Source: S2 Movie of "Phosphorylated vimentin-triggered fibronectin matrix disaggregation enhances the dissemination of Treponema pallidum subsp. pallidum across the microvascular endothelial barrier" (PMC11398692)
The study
The authors co-culture the syphilis spirochete Treponema pallidum subsp. pallidum (Tp, Nichols strain, grown in rabbits) with human dermal microvascular endothelial cells (HMEC-1), and study how the bacterium affects the fibronectin matrix around the cells and how it crosses the endothelial barrier.

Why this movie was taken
It is a check on the condition of the bacteria during co-culture. HMEC-1 cells were grown on slides in a 24-well plate for 24 hours, live Tp was added, and after 8 hours the slide was taken out and viewed by dark-field microscopy (a companion movie shows 6 hours). There is one panel and no fluorescent marker or stain: anything that scatters light looks bright on a dark background. Tp organisms are described as spiral-shaped. The matching still figure was taken at 400-fold magnification; no scale bar or clock is visible in the frames supplied, and the frame interval is not stated. Many frames in the file are repeats.

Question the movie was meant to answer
What is the viability and motility of Tp after 8 hours with HMEC-1 cells?

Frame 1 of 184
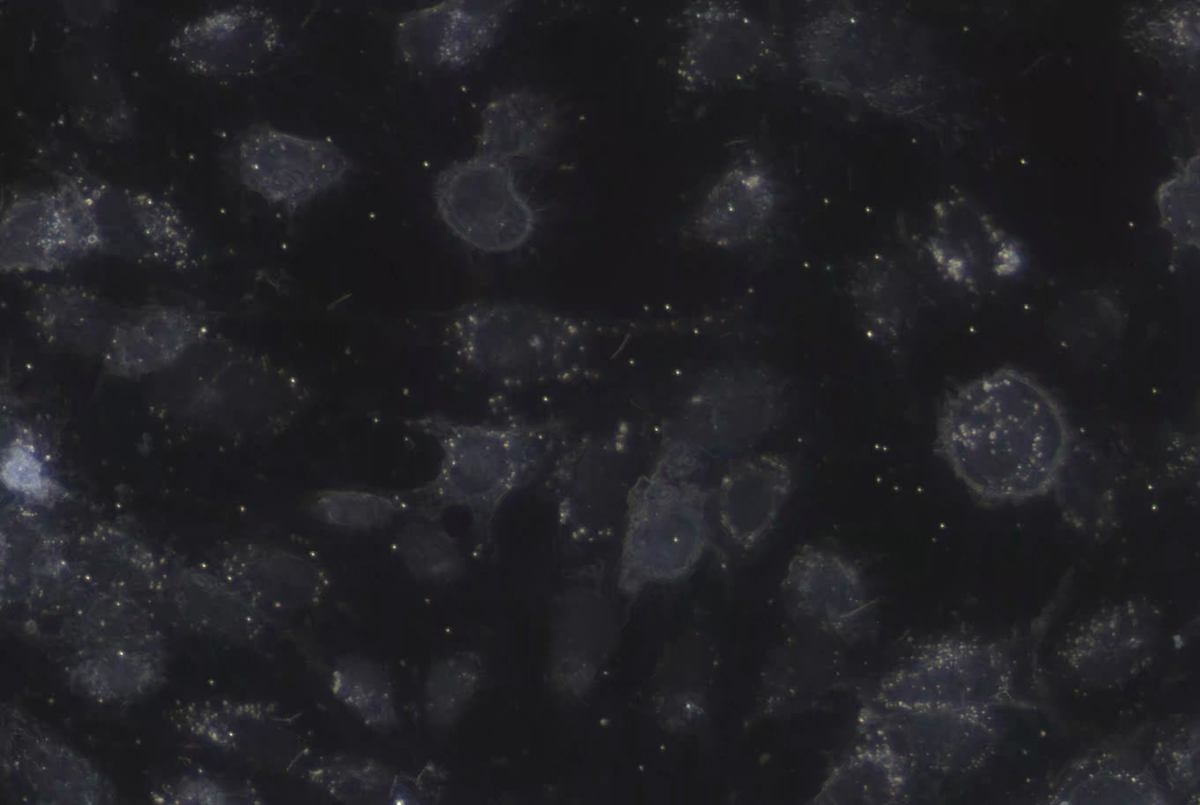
Two living partners share this slide: human microvascular endothelial cells, which line small vessels and lay down a fibronectin-rich matrix, and *Treponema pallidum*, a very thin spirochete that must cross such a lining to spread. In other work, Tp adhesins bind fibronectin and related host proteins, and the bacterium swims by rotating flagella enclosed in its periplasm, which drive bending waves along the whole cell body. Because Tp survives poorly away from host cells and oxygen harms it, sustained movement is a practical sign that it is alive; this movie tests that after 8 hours of co-culture.

The endothelial cells are mostly spread, with light-scattering granules, probably lysosomes and other vesicles, clustered in the cytoplasm around darker centres that are likely nuclei. They leave open gaps, so this field is not a sealed barrier. A few cells are rounded with sharp rims, perhaps detaching, dividing or stressed; one frame cannot say which. Fine, short filaments, the likely treponemes, lie in the gaps and against cell margins, some apparently touching cells. Their coils are barely resolved here, and the compact bright dots could be vesicles or debris. The bacteria look intact as slender rods, but a still image cannot show whether they are moving or firmly attached.

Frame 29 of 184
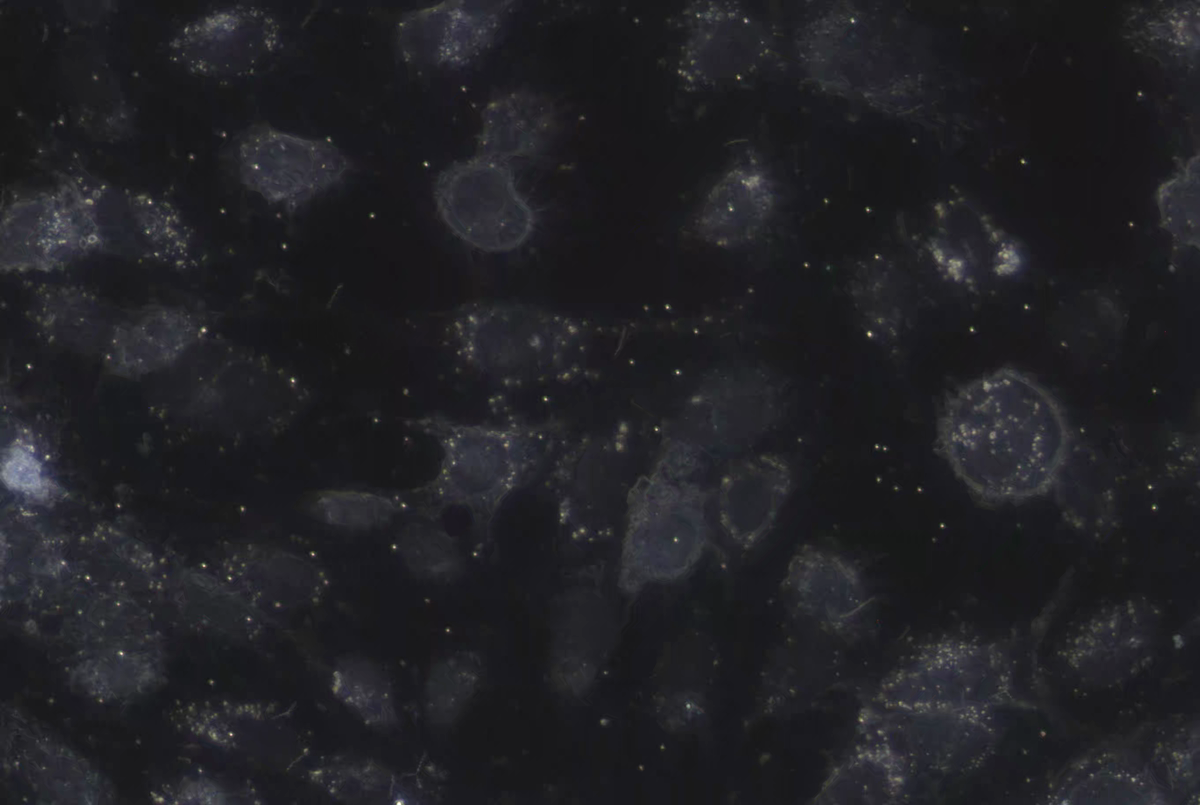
Treponemes held at one end swing together toward upright, a response that a shift in fluid flow would probably produce even without flagellar work. The two in the gaps between endothelial cells turn by about 27 and 17 degrees, and a third in a distant gap by about 26 degrees, largely between frames 15 and 22. The one farther from the central granular cell pivots about an end that hardly moves while its free end sweeps round. Bodies hundreds of micrometres apart would have no reason to beat in step, whereas a common push would line up their free ends; adhesion, perhaps to fibronectin, would supply the pivot.

Not every treponeme is fixed. A loose one near the field's edge travels about half a visible body length through a gap, and a small speck in another gap moves slightly the same general way, so fluid is probably moving over the slide. The treponeme at a granular cell's margin takes on a mild wave near its free end while the rest stays against the cell. This small flex is better evidence for flagellar drive than the swings, though flow could also bend a thin body. The endothelial cells and their granules hold position.

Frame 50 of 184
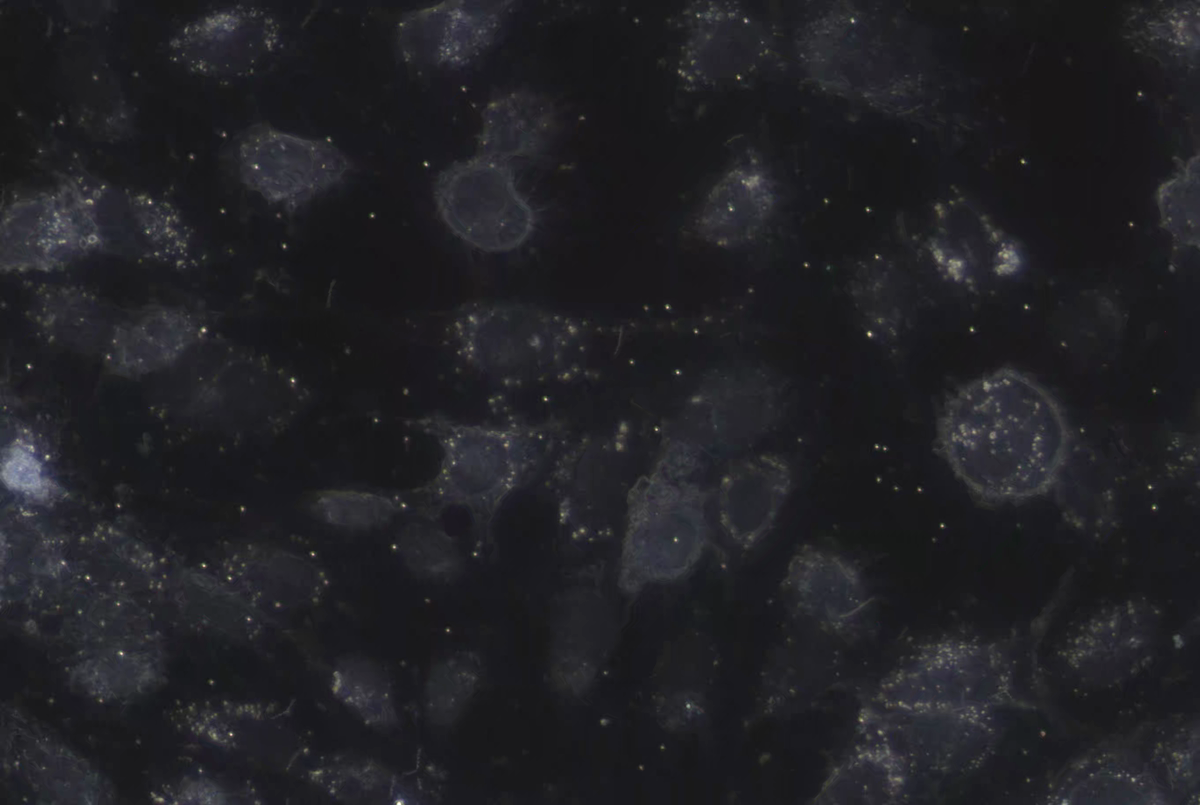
The tethered treponemes continue their shared swing toward upright, still as a moving fluid would turn them. The pair in the gaps rotate a further 18 and 12 degrees in the same sense without leaving their sites, and a treponeme just outside the margin of another granular cell now turns that way by about 20 degrees. The one in the distant gap has nearly finished its turn. Slight bows in the bodies show flexibility, which flagellar torque or drag on an anchored rod could exploit equally well.

The loose treponeme keeps advancing, by roughly a fifth of a body length, with its long axis close to upright while it moves obliquely. A spirochete swims along its axis, so carriage by the fluid is at least as likely as swimming. A small speck in a nearby gap moves farther in the direction toward which the free ends are turning, and it need not be alive. Most other dots stay put, probably because they are stuck.

The treponeme at the granular cell's margin changes little, perhaps because more of its length is held there. The endothelial cells show no visible change.

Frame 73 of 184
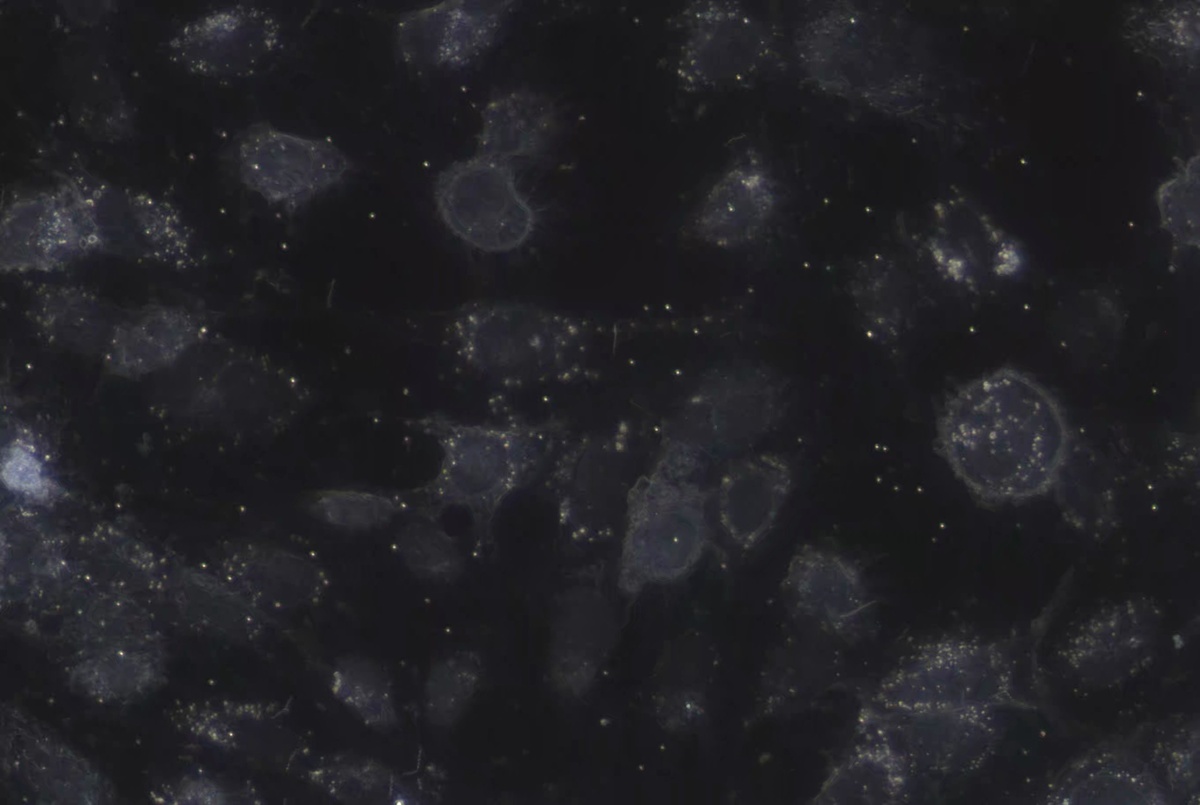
The tethered treponemes settle near their new upright angle, and their paths begin to differ slightly. The one near the central granular cell becomes almost vertical and straighter. Its neighbour in the gap swings a little past its earlier angle and comes back, ending close to where it started, and the one in the distant gap holds steady. The differences are only a few degrees after much larger common turns, so they barely weaken the shared-flow explanation; local flow, unequal tethers or flagellar work could each produce them.

The loose treponeme travels another third of a body length toward the margin of a spread endothelial cell, while staying close to upright. Its progress shows that not all the bacteria are anchored, but motion across its own long axis does not identify swimming.

The treponeme at the granular cell's margin keeps its contact while its free part loses some of its upward bend, so that contact has not made it rigid. The endothelial cells keep their outlines and granule positions, including the rounded ones, and show no response to the bacteria over this short interval.

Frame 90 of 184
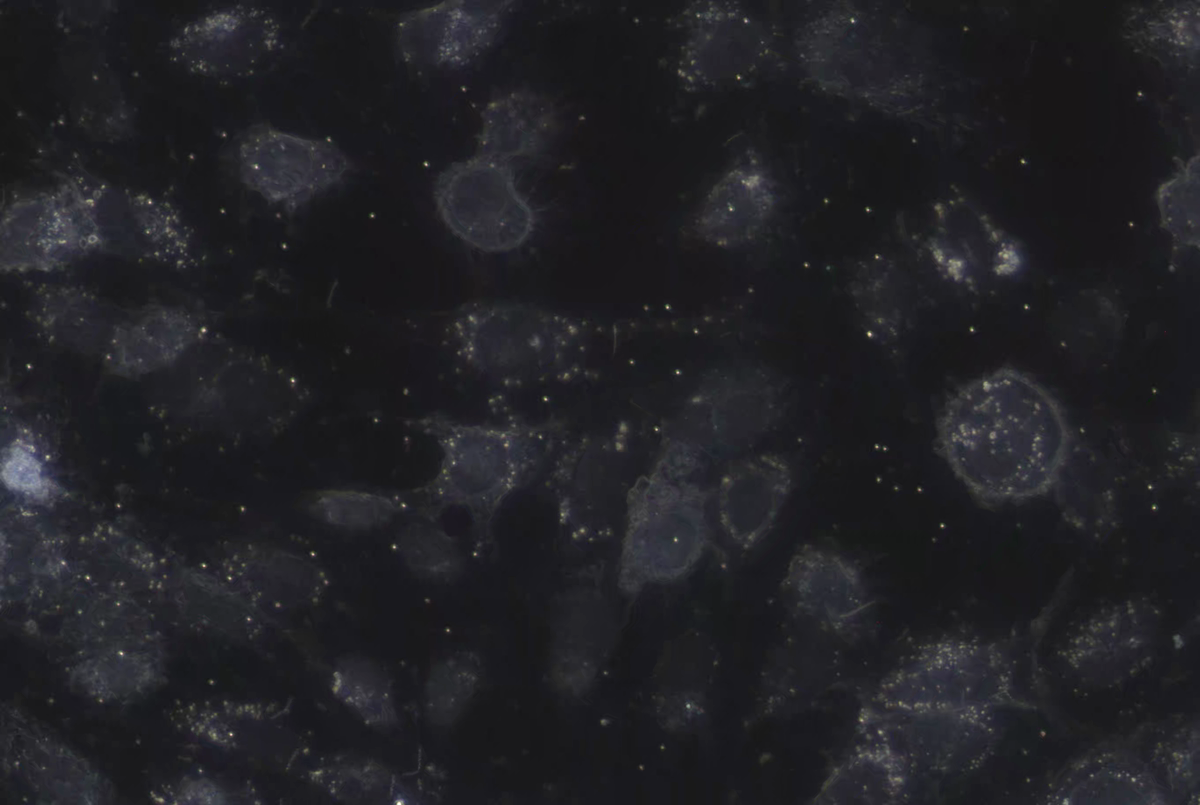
The tethered treponemes make small, unequal adjustments around their upright angles. The one in the gap farther from the central granular cell leans over by about 7 degrees and bows gently. Its neighbour beside that cell stays almost vertical, and the one in the distant gap straightens up by about 4 degrees. A uniform current should not turn them in different senses, so this interval leaves room for flagellar torque in individual bacteria, but uneven flow around cells, thermal wobble or different tethers could produce turns this small.

The loose treponeme advances only about an eighth of a body length as it reaches the margin of a spread endothelial cell. It may be brushing that cell, or the fluid may simply be slower there; no binding is shown.

A treponeme that stays still for this long is not thereby dead, because a held body may show little even when its motors work. The one at the granular cell's margin keeps its contact. The endothelial cells hold their shapes, and nothing crosses or enters them.

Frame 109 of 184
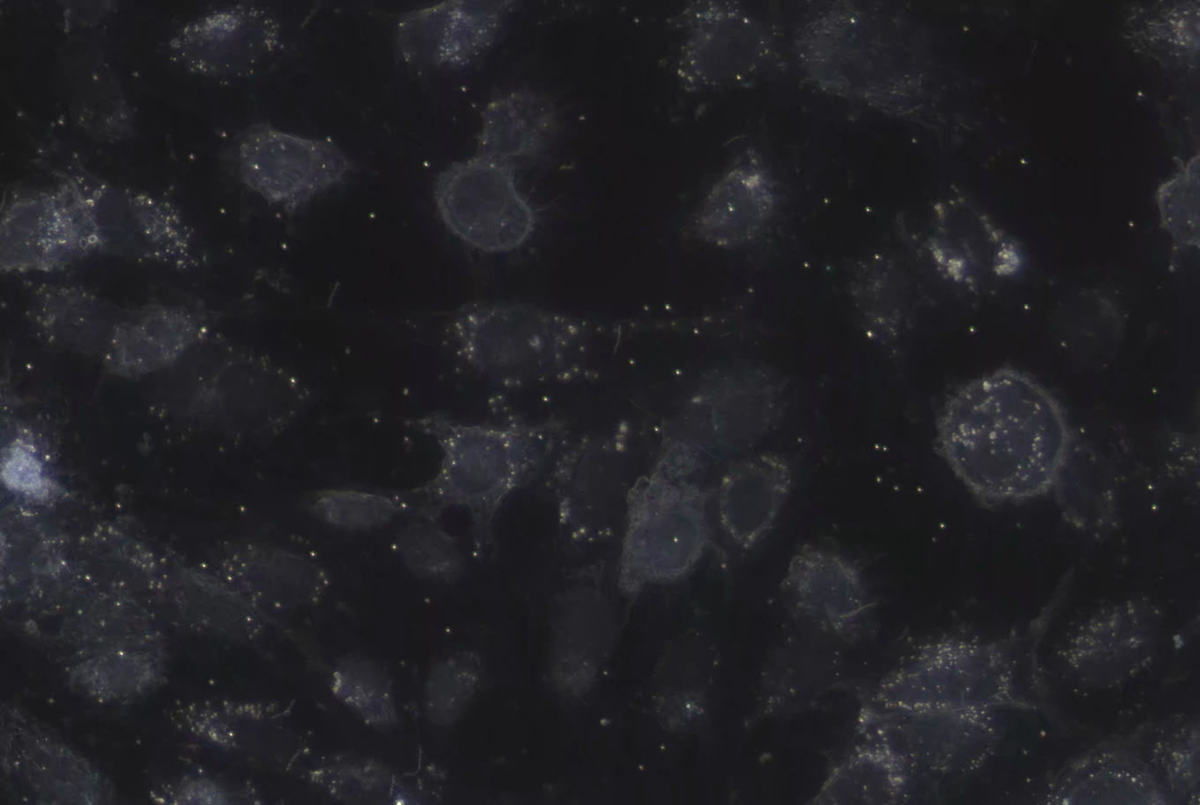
The treponemes in the gaps lean back together, so a change in flow again explains their shared motion without needing flagellar work. The one beside the central granular cell tilts by about 6 degrees and becomes bowed, its neighbour by about 4, and the one in the distant gap by about 3. The treponeme outside another granular cell's margin also drops by about 10 degrees. The new bow shows that the body is flexible, but drag on an anchored thin body can bend it just as torque from its flagella can. The renewed movement therefore does not by itself show that the quiet treponeme was alive.

The loose treponeme moves about a fifth of a body length and now overlaps the edge of the spread endothelial cell; focus does not tell whether it lies above or below it.

The treponeme at the granular cell's margin keeps its contact while its free part flexes slightly, consistent with partial attachment. Fine hair-like projections also fringe that cell; they could be endothelial retraction fibres or further treponemes. The endothelial cells hold their shapes, and no bacterium visibly enters one.

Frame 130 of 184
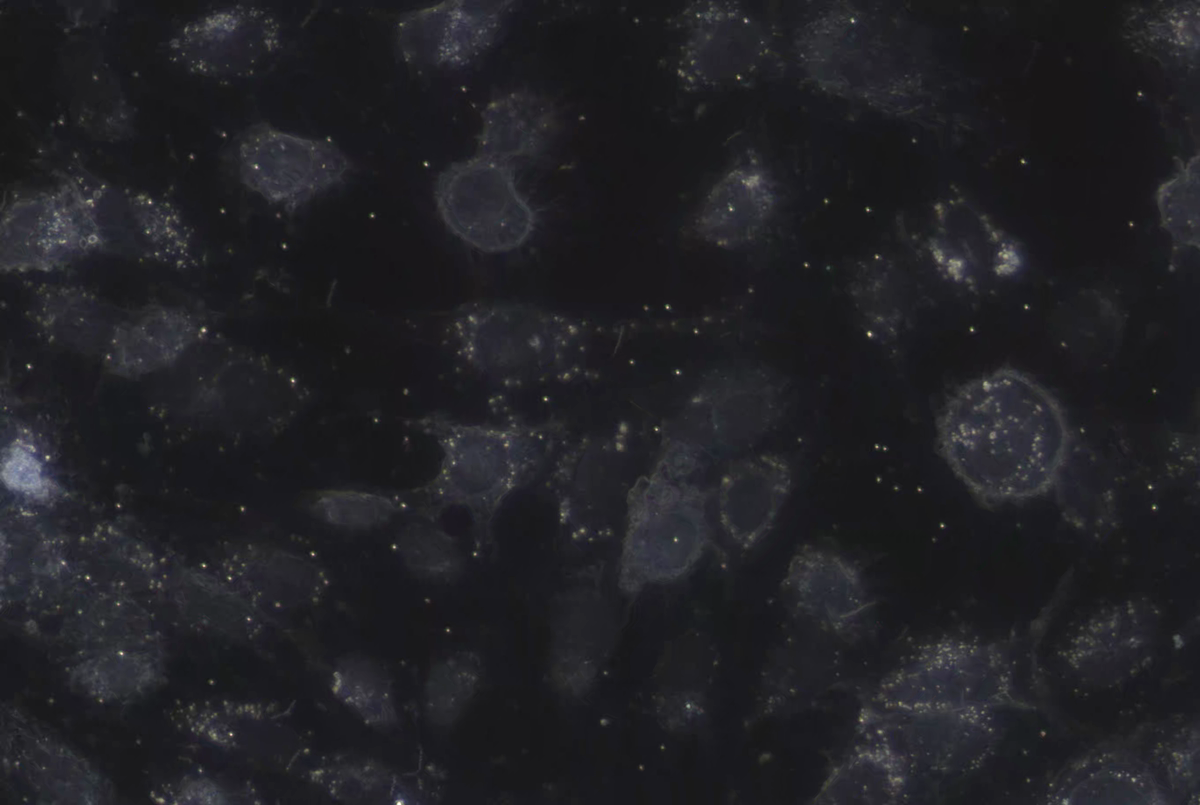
The two treponemes in the gaps between endothelial cells now turn in opposite senses, the clearest disagreement between them so far. The one beside the central granular cell leans over by about 5 degrees, while its neighbour swings about 6 degrees more upright. The one in the distant gap hardly moves, and the one outside another granular cell's margin turns about 10 degrees more upright. A single uniform current would not do this. Individual flagellar torque is one explanation, but the turns are much smaller than the earlier common swing, and eddies around cells or thermal wobble could also separate them.

The loose treponeme travels a third of a body length and comes to lie over or under the spread endothelial cell. It moves almost straight sideways with its body upright, which fits carriage by fluid better than swimming along its axis, although dragging or crawling on the cell surface remains possible.

The treponeme at the granular cell's margin changes little. The projections fringing several endothelial cells show no clear movement, which fits retraction fibres but also firmly held bacteria. The endothelial cells do not visibly respond.

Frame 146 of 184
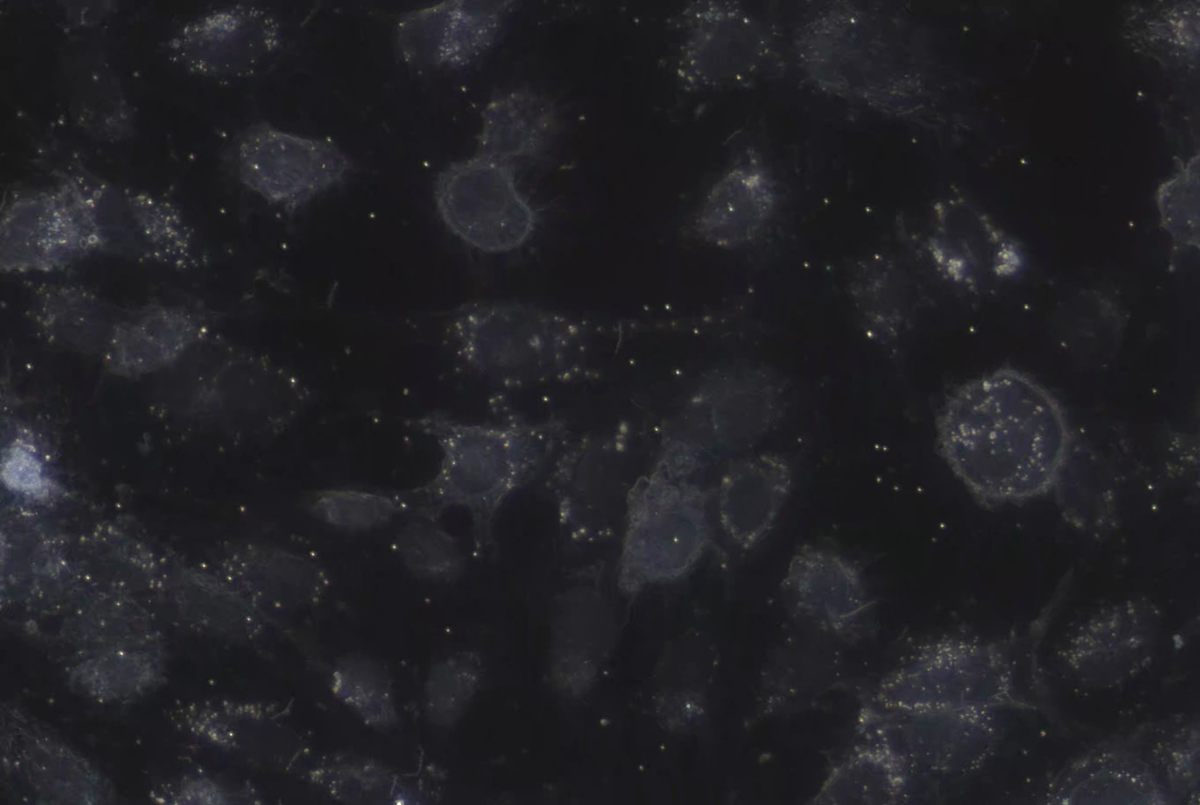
The treponeme beside the central granular cell swings about 8 degrees toward upright with a slight bow, while the others nearly hold their angles. Its neighbour in the gap tilts by only about 2 degrees, and the one in the distant gap does not measurably turn. A turn in one bacterium alone is what flagellar torque against a held end could give, and a uniform current could not, but a local eddy beside the granular cell or thermal wobble of a loose tether could also move a single body this far.

The loose treponeme moves on by about a fifth of a body length across the spread endothelial cell, its outline bending near the end farther from that cell's margin. It remains broadside to its path, so its travel still looks more like transport than swimming, and it may be passing over the cell instead of interacting with it.

The treponeme at the granular cell's margin keeps its contact and changes little, and the endothelial cells keep their outlines and granule positions. This interval fits living, flexible bacteria but does not separate them from passive ones, and it shows no passage across the endothelium.

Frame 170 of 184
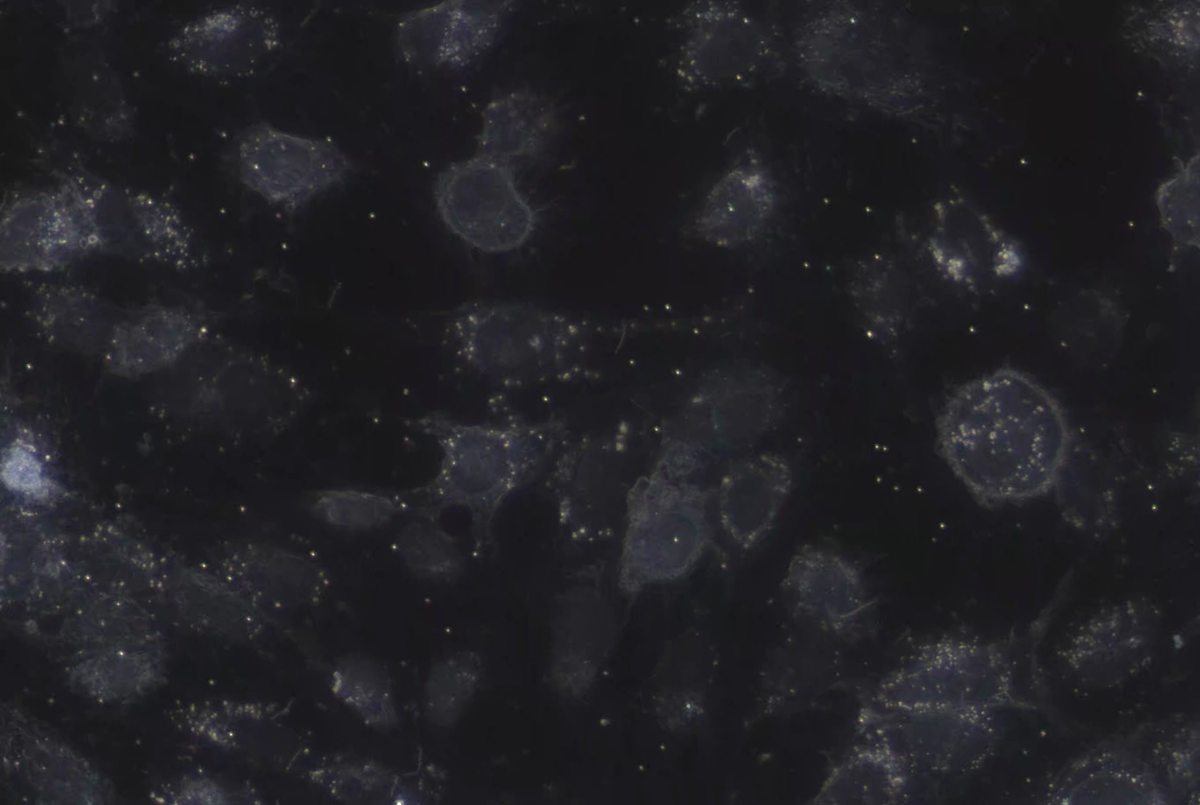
The treponemes in the gaps lean over together again, so the system shows another shared turn of the kind a change in flow would give. The pair near the central granular cell each tilt by about 7 degrees, and the one in the distant gap by about 13. A treponeme just outside the margin of another granular cell turns the other way by about 11 degrees and forms a smooth arc. That exception could reflect its own flagellar torque, but flow deflected by the cell beside it would also give it a different direction.

The loose treponeme makes one of its quickest advances, nearly half a body length across the spread endothelial cell. This happens while the free ends in the gaps tip back toward the side to which it is moving, which links the two motions to a common fluid push more readily than to separate motors.

The treponeme at the granular cell's margin keeps its contact and changes little. The endothelial cells do not visibly respond. The bacteria remain intact and flexible at 8 hours, but this interval adds little direct evidence of motility and gives no fraction alive.

